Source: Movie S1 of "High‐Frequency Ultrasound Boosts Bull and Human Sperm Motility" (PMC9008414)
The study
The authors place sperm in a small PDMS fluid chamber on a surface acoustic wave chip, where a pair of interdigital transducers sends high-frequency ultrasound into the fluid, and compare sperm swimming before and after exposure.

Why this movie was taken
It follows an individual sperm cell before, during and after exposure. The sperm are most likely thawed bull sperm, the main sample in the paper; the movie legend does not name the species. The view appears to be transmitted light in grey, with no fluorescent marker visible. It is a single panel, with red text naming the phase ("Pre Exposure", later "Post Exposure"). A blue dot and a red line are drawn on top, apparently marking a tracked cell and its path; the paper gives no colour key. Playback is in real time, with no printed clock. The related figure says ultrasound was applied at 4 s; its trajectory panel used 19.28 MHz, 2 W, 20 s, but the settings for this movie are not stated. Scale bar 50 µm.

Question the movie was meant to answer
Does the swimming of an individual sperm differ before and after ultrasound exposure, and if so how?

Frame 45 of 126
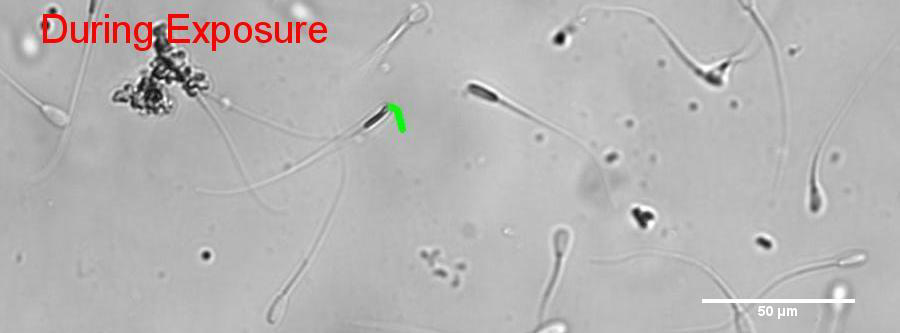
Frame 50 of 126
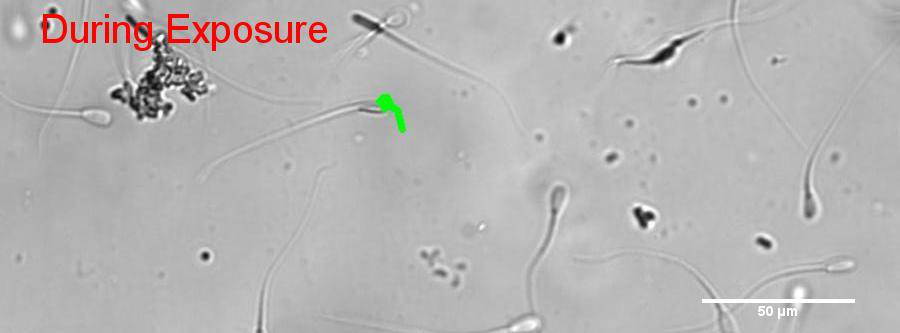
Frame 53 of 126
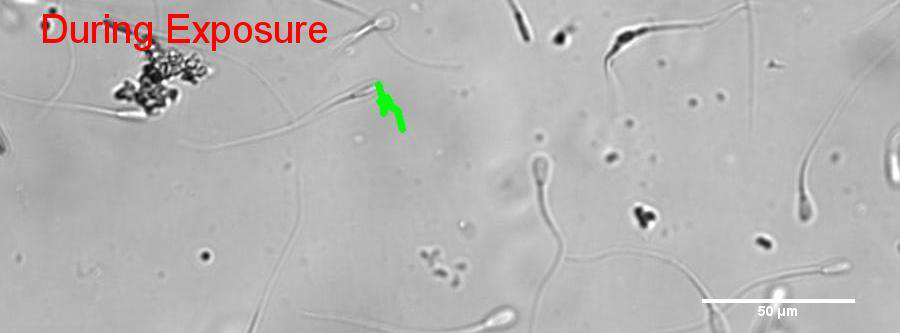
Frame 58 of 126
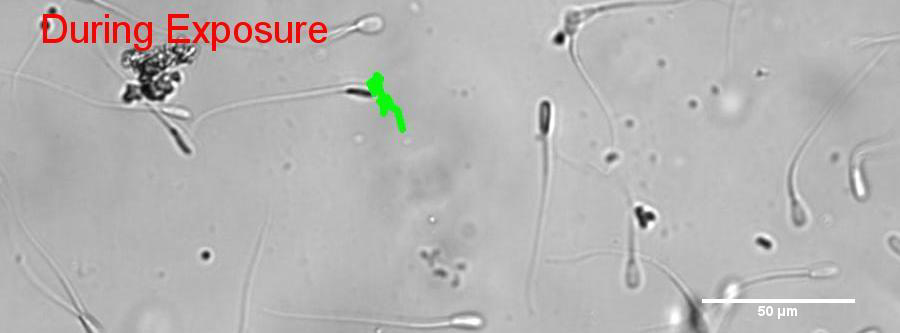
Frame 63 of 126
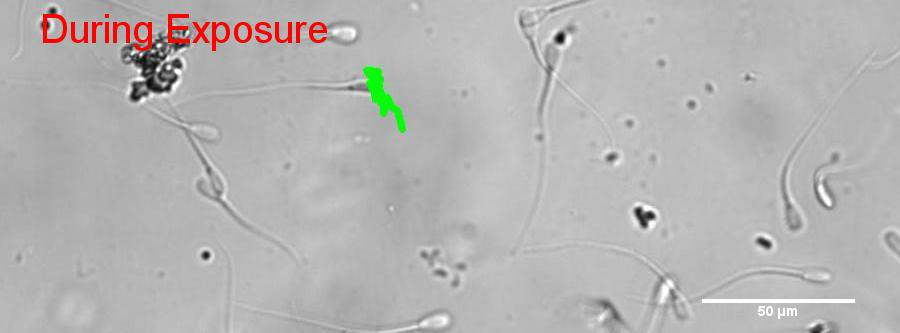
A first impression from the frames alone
A second sperm can be followed before and after switch-off: it does not pause, and its gain looks close to the lost headwind. Seen: the bright-headed sperm approaching in frames 45-53 appears continuous with the upper of the two cells that the notes describe as leaving the clump (54-58), so it probably passed beneath the debris and did not escape from inside it. Rough readings give about 2-3 µm per frame during exposure and about 4 µm per frame after it (86-100), with no stop at switch-off. The faster pace may begin around frames 81-84. Weak cells drifted roughly 1-3 µm per frame in the opposing direction. Inference: this neighbour acts as an internal comparison. Loss of headwind could explain most of its gain, whereas the tracked cell's rise to about 6 µm per frame from 1-1.6 before exposure is larger, and its baseline had no headwind. This also corrects the earlier idea that escape from debris sped up both cells.

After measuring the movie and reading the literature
Neighbouring sperm's speed-up is mostly lost headwind
A sperm swimming beside the featured one seems to speed up when the ultrasound is switched off, but most of that change in this one cell is the sound-driven current stopping, and any real change in its own swimming is too small to see here.

What could not be tested comes first. Flow was not measured at the sperm's exact height, the beat is undersampled, the pre-exposure baseline is four frames, and Movie 2 gave no neighbour to compare. The claim therefore concerns one cell.

The observation is real. The second sperm passes beneath the debris clump: its tail is continuous while the other emerging head has a separate tail. It is hidden for about a frame at the later particle group. It never pauses. Raw speed is 4.5 µm/frame on entry (38-41, a stretch the first reader missed), 3.0 early and 2.2 late in exposure, and 4.3 afterwards.

A free particle close to it moves the other way at 2.5 µm/frame and stops at frames 83-84. The sperm's own change-point is 83.0, before the printed label at 85. Subtracting local flow gives about 4.7 early, 4.3-4.8 late and 4.3-4.7 after, against 4.5-5.3 before. Lost headwind explains 5.5-6.7 of the 6.9 px/frame gain. Four-frame windows scatter by 0.34-0.91 µm/frame, so a modest intrinsic change, such as the paper's +8% at 5 s, cannot be excluded.

Of three non-featured cells followed across a switch, two fit. The second, swimming downstream at switch-on, is 7.1 µm/frame before and after correction. The third, out of focus at switch-off, does not: corrected with in-focus flow it rises from 2.9 to 4.8. Stronger flow at its height, or a real gain, could explain it.

The featured cell rises more, from 1.3 to 6.0 µm/frame, but sits still for 15 frames after switch-off with its tail straight from the clump, then breaks away. So the first reader's contrast is only partly supported: its rise exceeds lost headwind, but release from debris remains possible for that cell, and a weak drift existed just before exposure.

The paper reports that the flow stops at once and that swimming stays faster, citing this movie; Fig 1c marks only the featured cell. Its dose data a check and 10 s at 2 W non-significant, and this exposure lasted about 4 s if playback is real time. An unboosted bystander does not contradict the 20 s population result. A later paper already warns that streaming makes such tracking highly problematic, and swimming plus advection is established for bull sperm. This is ordinary physics, useful mainly as a caution about the demonstration movie.

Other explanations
1. A real boost lasting after switch-off, hidden by drift and baseline error. Raw speed before equals after, and the paper's mean for 5 s at 2 W is only +8%, not significant, which this cell cannot exclude. C3's rise of 2.9 to 4.8 could be such a boost or unmeasured flow. About 10% as a major cause in the main cell.
2. Direct slowing by acoustic force or height change during exposure. Stays in focus, but not separable from flow at its height. About 5%.
3. Escape from the clump. It passes beneath, and the change comes about 25 frames later together with a particle. Under 3% for this cell. For the featured cell it remains open: it looks held by its tail, straight and still over 85-99, then freed at 100-101.
4. Identity swap. Tail, heading and speed are continuous. Under 3%.
5. Splice at the label. Cell and particle are continuous across 84-85 and the change precedes the label. Under 2%.

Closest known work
PMC9008414 (opened): same movie; reports the flow and its immediate stop, does not compare a neighbour or subtract drift.
PMC10866541 (opened, passages read): says radiation force and streaming displace sperm and make tracking individuals before and after exposure 'highly problematic', and records after streaming ceases. Nearest to this concern. Differs: human sperm, 40 MHz, droplets, and it claims a boost at onset of exposure, which goes against a no-gain reading.
PMC4031982 (opened, passages read): bull and human sperm velocity as self-swimming plus advection. Differs: pressure-driven flow, no ultrasound.
PMC4804285 (abstract only): passive rheotaxis.
Left as new: only the measurement on this cell in Movie S1. No re-analysis of it was found.

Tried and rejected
Automated head linking gave 10, 29 and 11 mixed tracks with medians 2.9, 3.8, 4.35 µm/frame before, during, after. The before-to-after rise goes in the paper's direction, but tracks mix cells, fragments and drifters, so it is no population test either way. Path speed of the main cell is 4.6 before, 4.1/3.9 during, 4.9/4.7 after: a few percent higher after, undersampled. Automated particle linking outside exposure found mostly stuck debris, so flow at the switches was read by hand. C3 corrected with in-focus flow rises 2.9 to 4.8, against the reading. Movie 2 gave no usable neighbour.

